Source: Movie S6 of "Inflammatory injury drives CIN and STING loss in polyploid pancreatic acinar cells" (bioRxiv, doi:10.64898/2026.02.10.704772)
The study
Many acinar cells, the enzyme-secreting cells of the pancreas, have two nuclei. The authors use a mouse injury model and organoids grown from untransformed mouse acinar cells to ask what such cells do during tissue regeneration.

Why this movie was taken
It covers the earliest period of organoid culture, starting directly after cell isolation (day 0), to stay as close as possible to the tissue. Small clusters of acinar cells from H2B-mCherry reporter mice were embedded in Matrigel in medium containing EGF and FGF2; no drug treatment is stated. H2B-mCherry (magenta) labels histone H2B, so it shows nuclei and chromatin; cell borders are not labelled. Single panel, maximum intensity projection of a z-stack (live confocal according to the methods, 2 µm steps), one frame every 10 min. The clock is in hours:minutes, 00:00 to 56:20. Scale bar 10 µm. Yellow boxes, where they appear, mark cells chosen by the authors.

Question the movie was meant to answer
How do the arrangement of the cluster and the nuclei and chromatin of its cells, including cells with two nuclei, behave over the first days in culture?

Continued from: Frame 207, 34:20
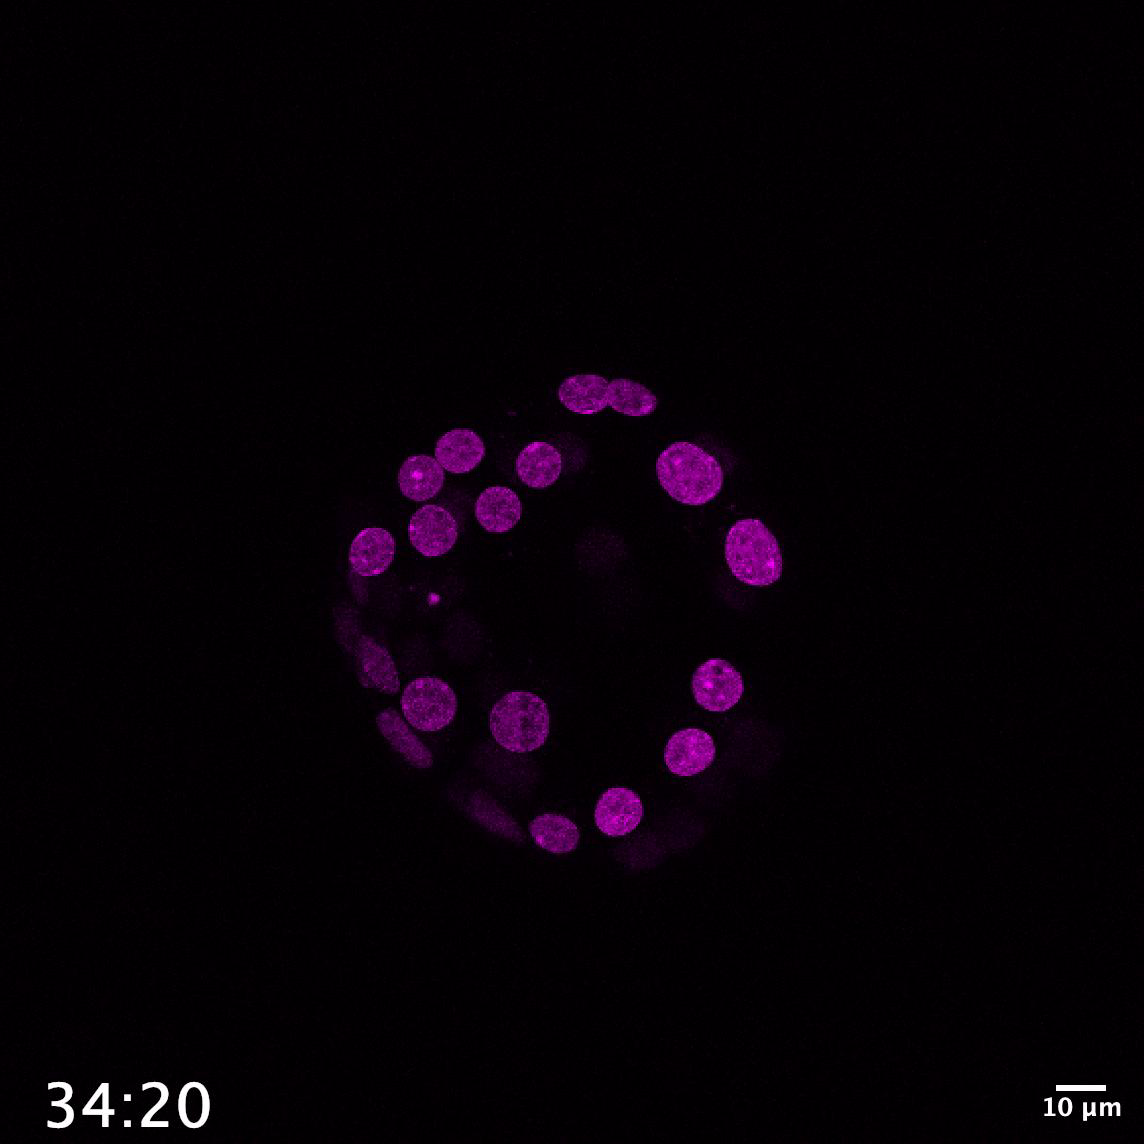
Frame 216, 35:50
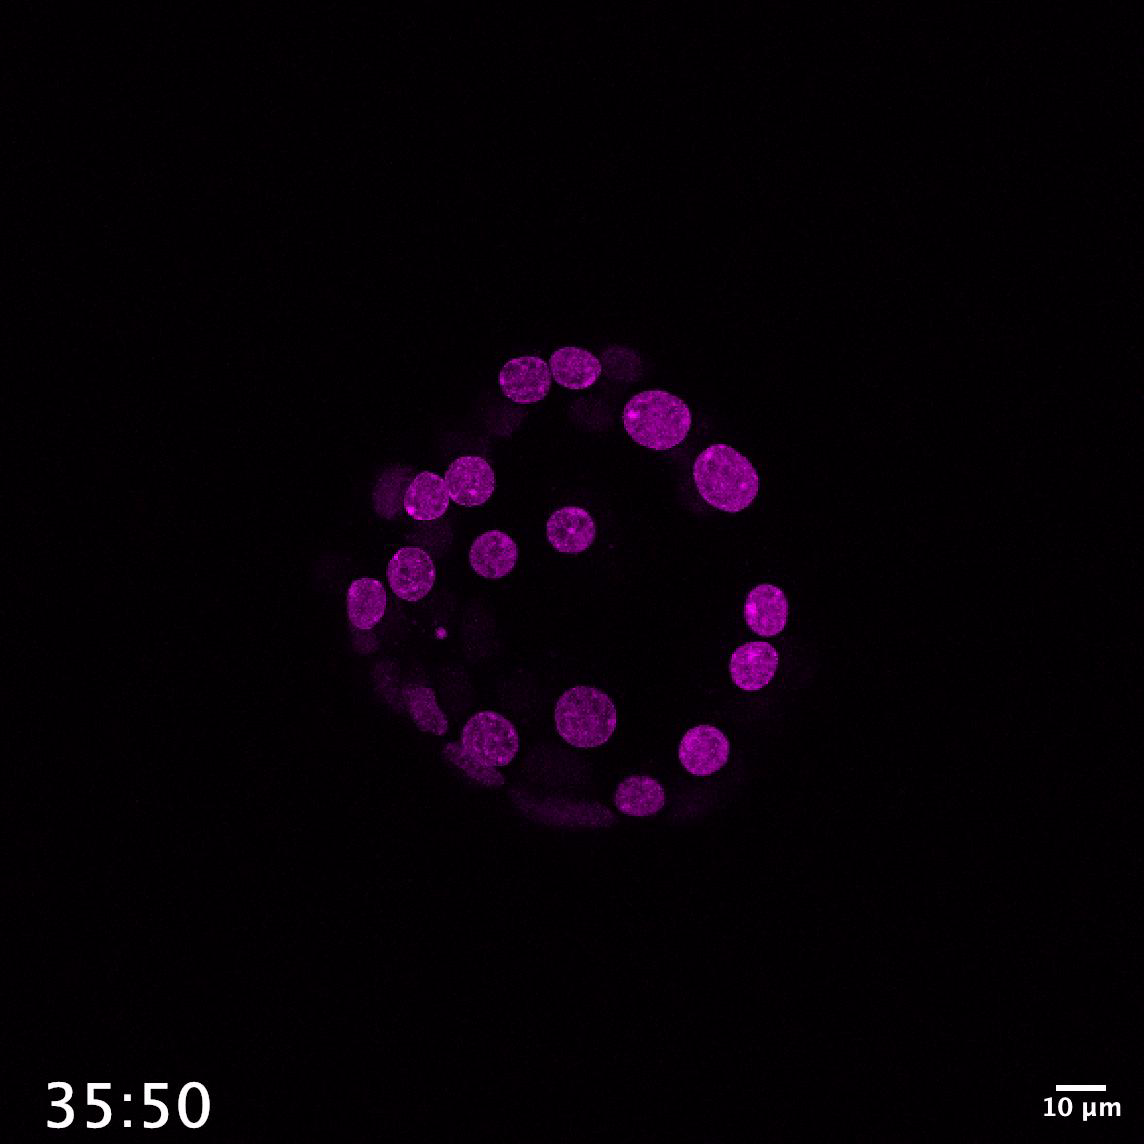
The cluster resumes steady anticlockwise turning while still rolling. Nuclei around the rim advance about 15-25°, faster than over the previous interval, with the top touching pair and large nuclei slowest. Bright nuclei on one face sink across the projected ring as faint ones emerge at the upper and left edges, fitting the opposite face rolling into view. The traction driving both motions is probably oblique to the imaging plane.

The former inner pair, now on the right wall, closes from about 14-15 to 11 µm, so last interval's widening did not rule out a shared cell. The outer pair that slid past the top chain keeps touching at 9-10 µm, strengthening its candidacy, while that chain spreads to 16-17 µm, arguing for separate cells. The large nuclei ease to 18 µm, still unresolved.

A 2 µm H2B-positive body travels with neighbouring nuclei, possibly a chromatin fragment or micronucleus. All full-sized nuclei remain in interphase.

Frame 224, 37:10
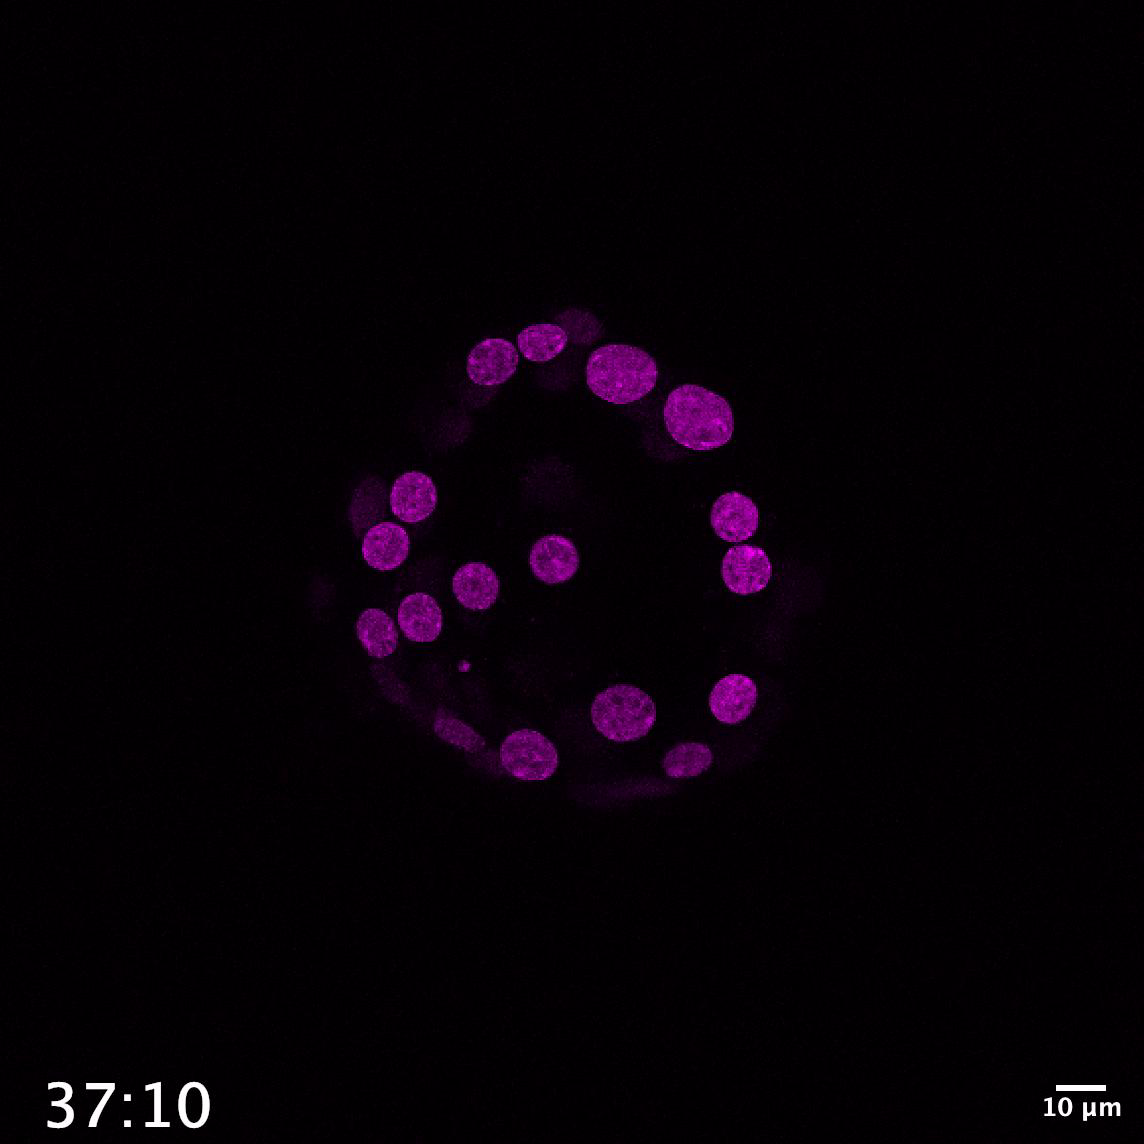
The cluster keeps turning anticlockwise while its face still rolls, but the wall cells advance unevenly, so they redistribute within a continuous rim. The right-wall pair and the upper-left pair each advance about 20-27° around the ring, the bottom nuclei 12-17°, the large nuclei 11-13°, and the top pair only about 7°. The right-wall pair therefore closes on the large nuclei (28 to about 21 µm), while a gap widens ahead of the top pair (23 to 32 µm). Unequal traction on Matrigel could cause this, though tilt also distorts projected distances.

The top and right-wall pairs hold about 11 µm through this motion, supporting both as binucleate candidates. The upper-left outer pair opens to 11-12 µm, so its contact is less constant. Nearby, the leading chain nucleus nears both its outer neighbour (9 µm) and the next chain nucleus (17 to 13 µm), again making partners ambiguous. The large nuclei stay 18 µm apart.

The 2 µm chromatin body persists, so it is not transient debris. Full-sized nuclei remain in interphase.

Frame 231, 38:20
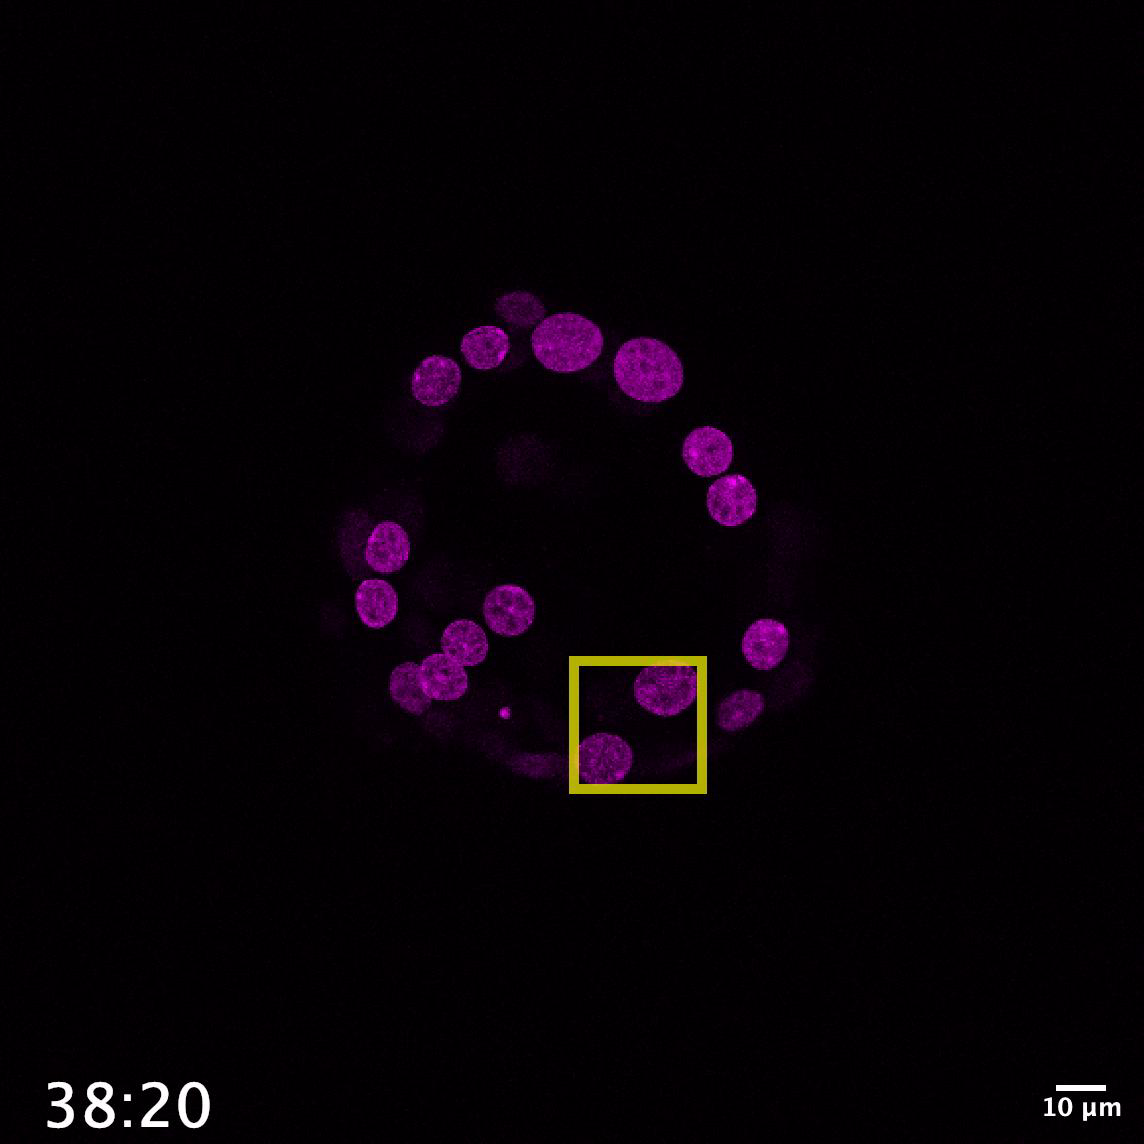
The cluster now turns more evenly: most rim nuclei, including the large ones, advance about 13-22° anticlockwise, and the lagging top pair speeds up to about 18°. Better-aligned traction probably reduces sliding between neighbours. Rolling also continues, carrying the four-nucleus chain toward the lower-left rim. Its gaps shrink from 9-16 to 7-11 µm and its outer nuclei overlap, probably because the curved wall is seen increasingly edge-on, so this does not reveal partners.

The authors now box two similar nuclei near the bottom. Both are about 11-12 µm wide, against 9-10 µm for most neighbours, which would fit replicated DNA, though flattening could contribute. They remain 18-21 µm apart. If they share a cell, as the box may imply, nuclei of one acinar cell can lie this far apart, so the similar gap between the two largest nuclei does not argue against a shared cell.

The boxed nuclei still have mottled interphase chromatin, with no clear condensation. The small chromatin body persists.

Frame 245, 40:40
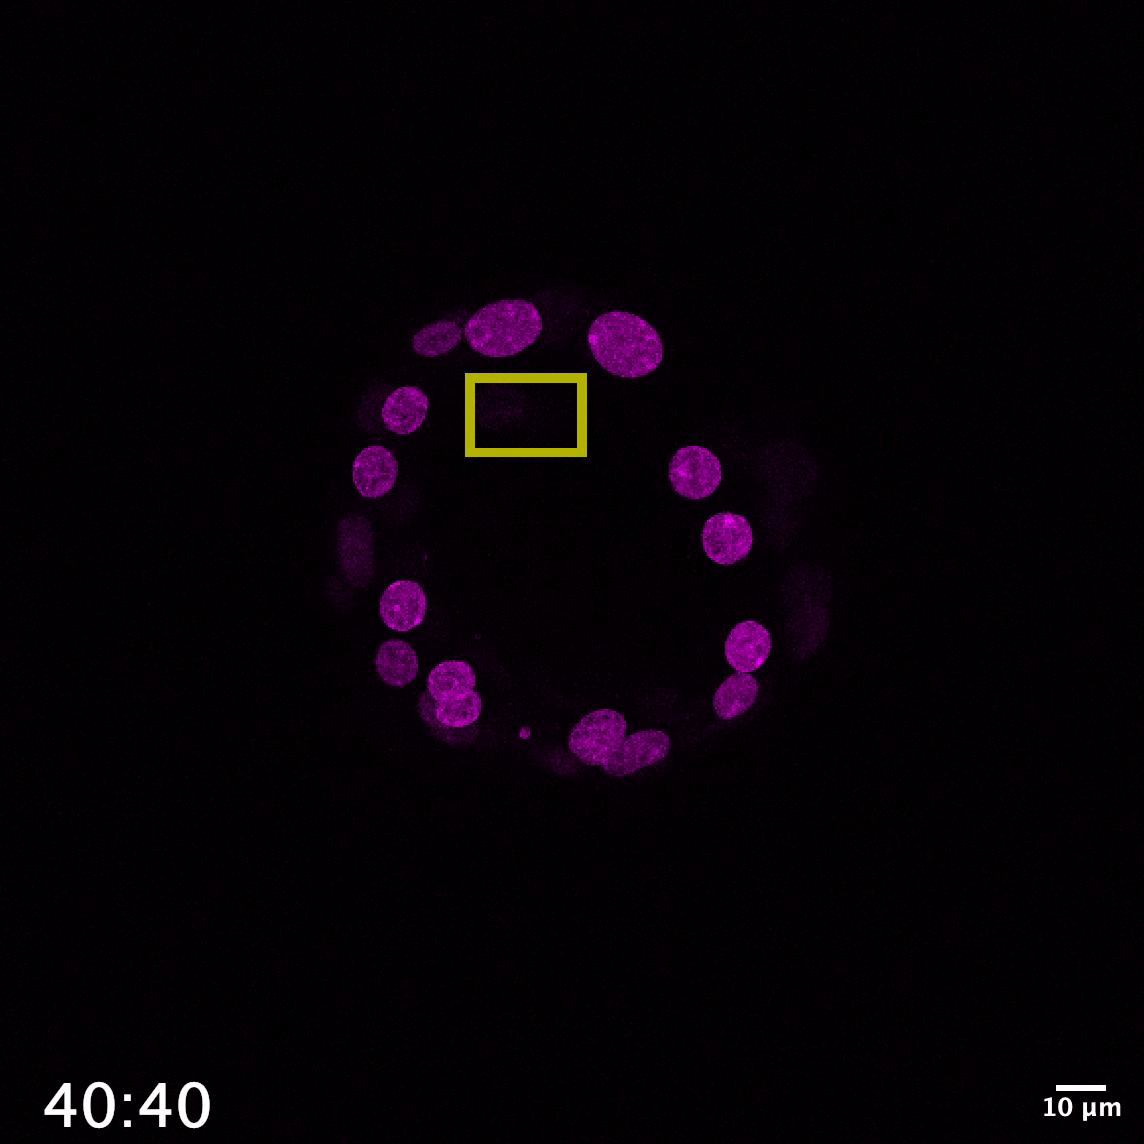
A binucleate cell has divided, with both nuclei's chromosomes joining one mitosis. The two boxed nuclei coarsen in step at 38:40 and are ragged chromosome masses by 38:50, fitting a shared cytoplasm with common mitotic kinase activity. At 39:10 the masses link, probably gathered by spindle microtubules after envelope breakdown, and by 39:30 they form one compact figure resembling a metaphase plate. At 39:40 it has split into only two masses about 9 µm apart, so anaphase was bipolar; both are smooth, adjacent nuclei by 40:10. The whole sequence takes about an hour. In other polyploid cells, extra centrosomes can cluster to give such a bipolar spindle (PMC8534039). If both starting nuclei were diploid, each daughter would be tetraploid, but H2B does not measure ploidy. Nor does it show cytokinesis, so two mononucleate cells or one binucleate cell remain possible. A speck between the separating masses at 39:40-39:50 is probably lagging chromatin, since the older 2 µm chromatin body lies well away.

The parent nuclei began about 19 µm apart, so wide spacing is compatible with a shared cell. Meanwhile the upper-left flank advances about 30° while the right flank nearly stalls. A new box encloses a faint nucleus with an even fainter neighbour, neither visibly condensed.

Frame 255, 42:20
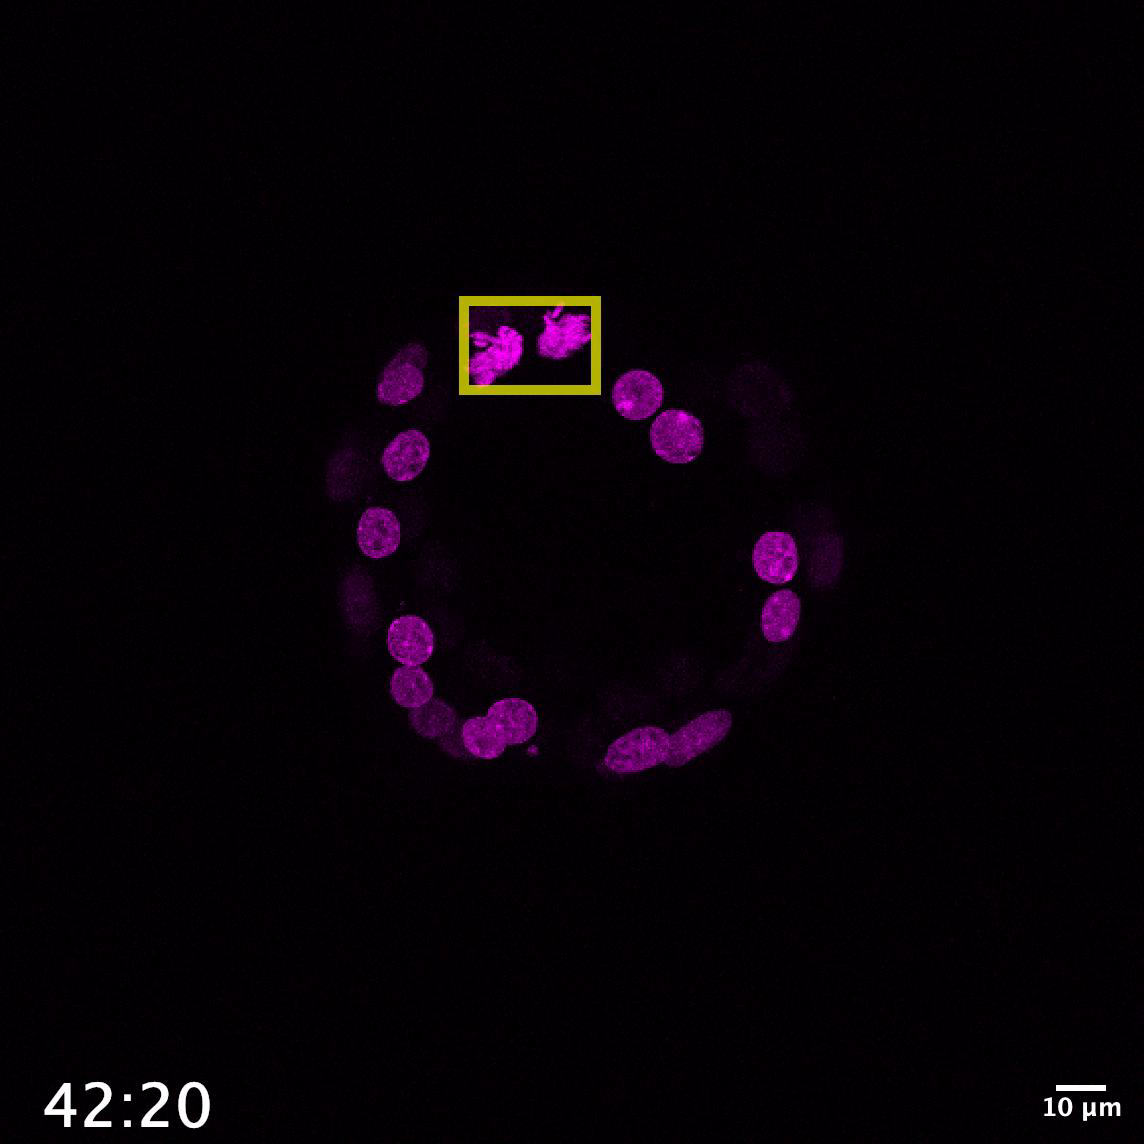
Two more binucleate cells enter mitosis within an hour, so cell-cycle entry is now spreading through the cyst. On its dim face, the newly boxed pair, one faint nucleus and an even fainter, probably deeper one, condenses together at 41:00, its chromosomes interlock at 41:10 and by 41:20-41:30 form one ring-like figure. At 41:40 this has become a compact bright mass and a fainter mass about 14 µm away, with a speck between them: probably a bipolar anaphase with lagging chromatin, though the deep daughter is barely detectable.

The two largest nuclei then follow. They are mottled until 41:50, coarser at 42:00, and sharply threaded at 42:10, with chromatin lining the nuclear edge as in prophase. By 42:20 they are dense masses with projecting arms and no smooth outline, fitting prometaphase after envelope breakdown. Their centres close from about 22 to 14 µm over the last 20 minutes, probably as cell rounding and a common spindle bring them together. Synchrony and convergence strongly support one binucleate cell, whose large nuclei may have been polyploid. The masses are still separate, so a joint plate is not yet visible.

Meanwhile the rim keeps turning anticlockwise, about 25-35° on the right flank and 10-15° on the left, so growth-cycle entry does not halt collective motion.

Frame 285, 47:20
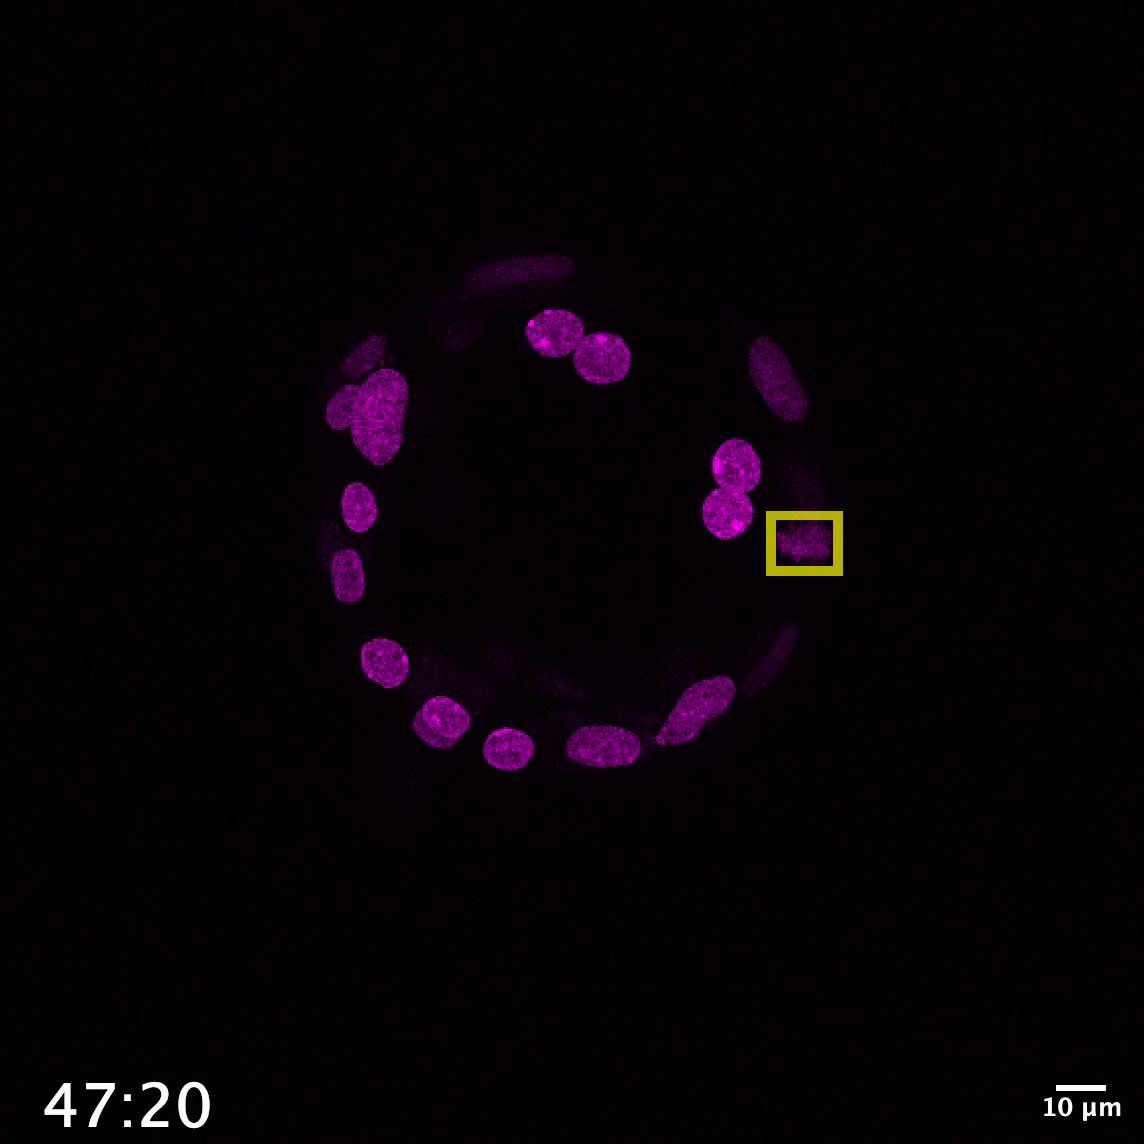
The large binucleate cell pools its chromosomes and divides. By 42:40 its two masses form one joint figure about 21 µm long; at 42:50 this has split into two masses 13 µm apart, joined in part by a chromatin thread, and they reach 25 µm by 43:10. Two prometaphase nuclei therefore give two daughters through one bipolar anaphase. Small H2B-positive bodies persist between the daughters past 44:00, probably lagging chromatin that could form micronuclei. One daughter becomes a bright, elongated nucleus (about 11 × 17-19 µm) in the upper-left wall; the other flattens along the top. Cytokinesis and ploidy remain unseen.

An unboxed pair of faint, nearly touching nuclei on the upper right flank does the same. They condense together at 43:30, merge at 43:40, split into two masses at 43:50 and remain linked by a thread at 44:00. One daughter flattens into an elongated right-flank nucleus; the other sinks out of focus.

A third, single-looking nucleus on the right flank is smooth until 46:50, ragged at 47:00 and a plate-like bar by 47:10-47:20; a faint body above it stays outside the bar, so how many nuclei entered is unclear.

Rotation slows to a median of only about 10-15° in five hours. Two close pairs stay in interphase, so division remains asynchronous.

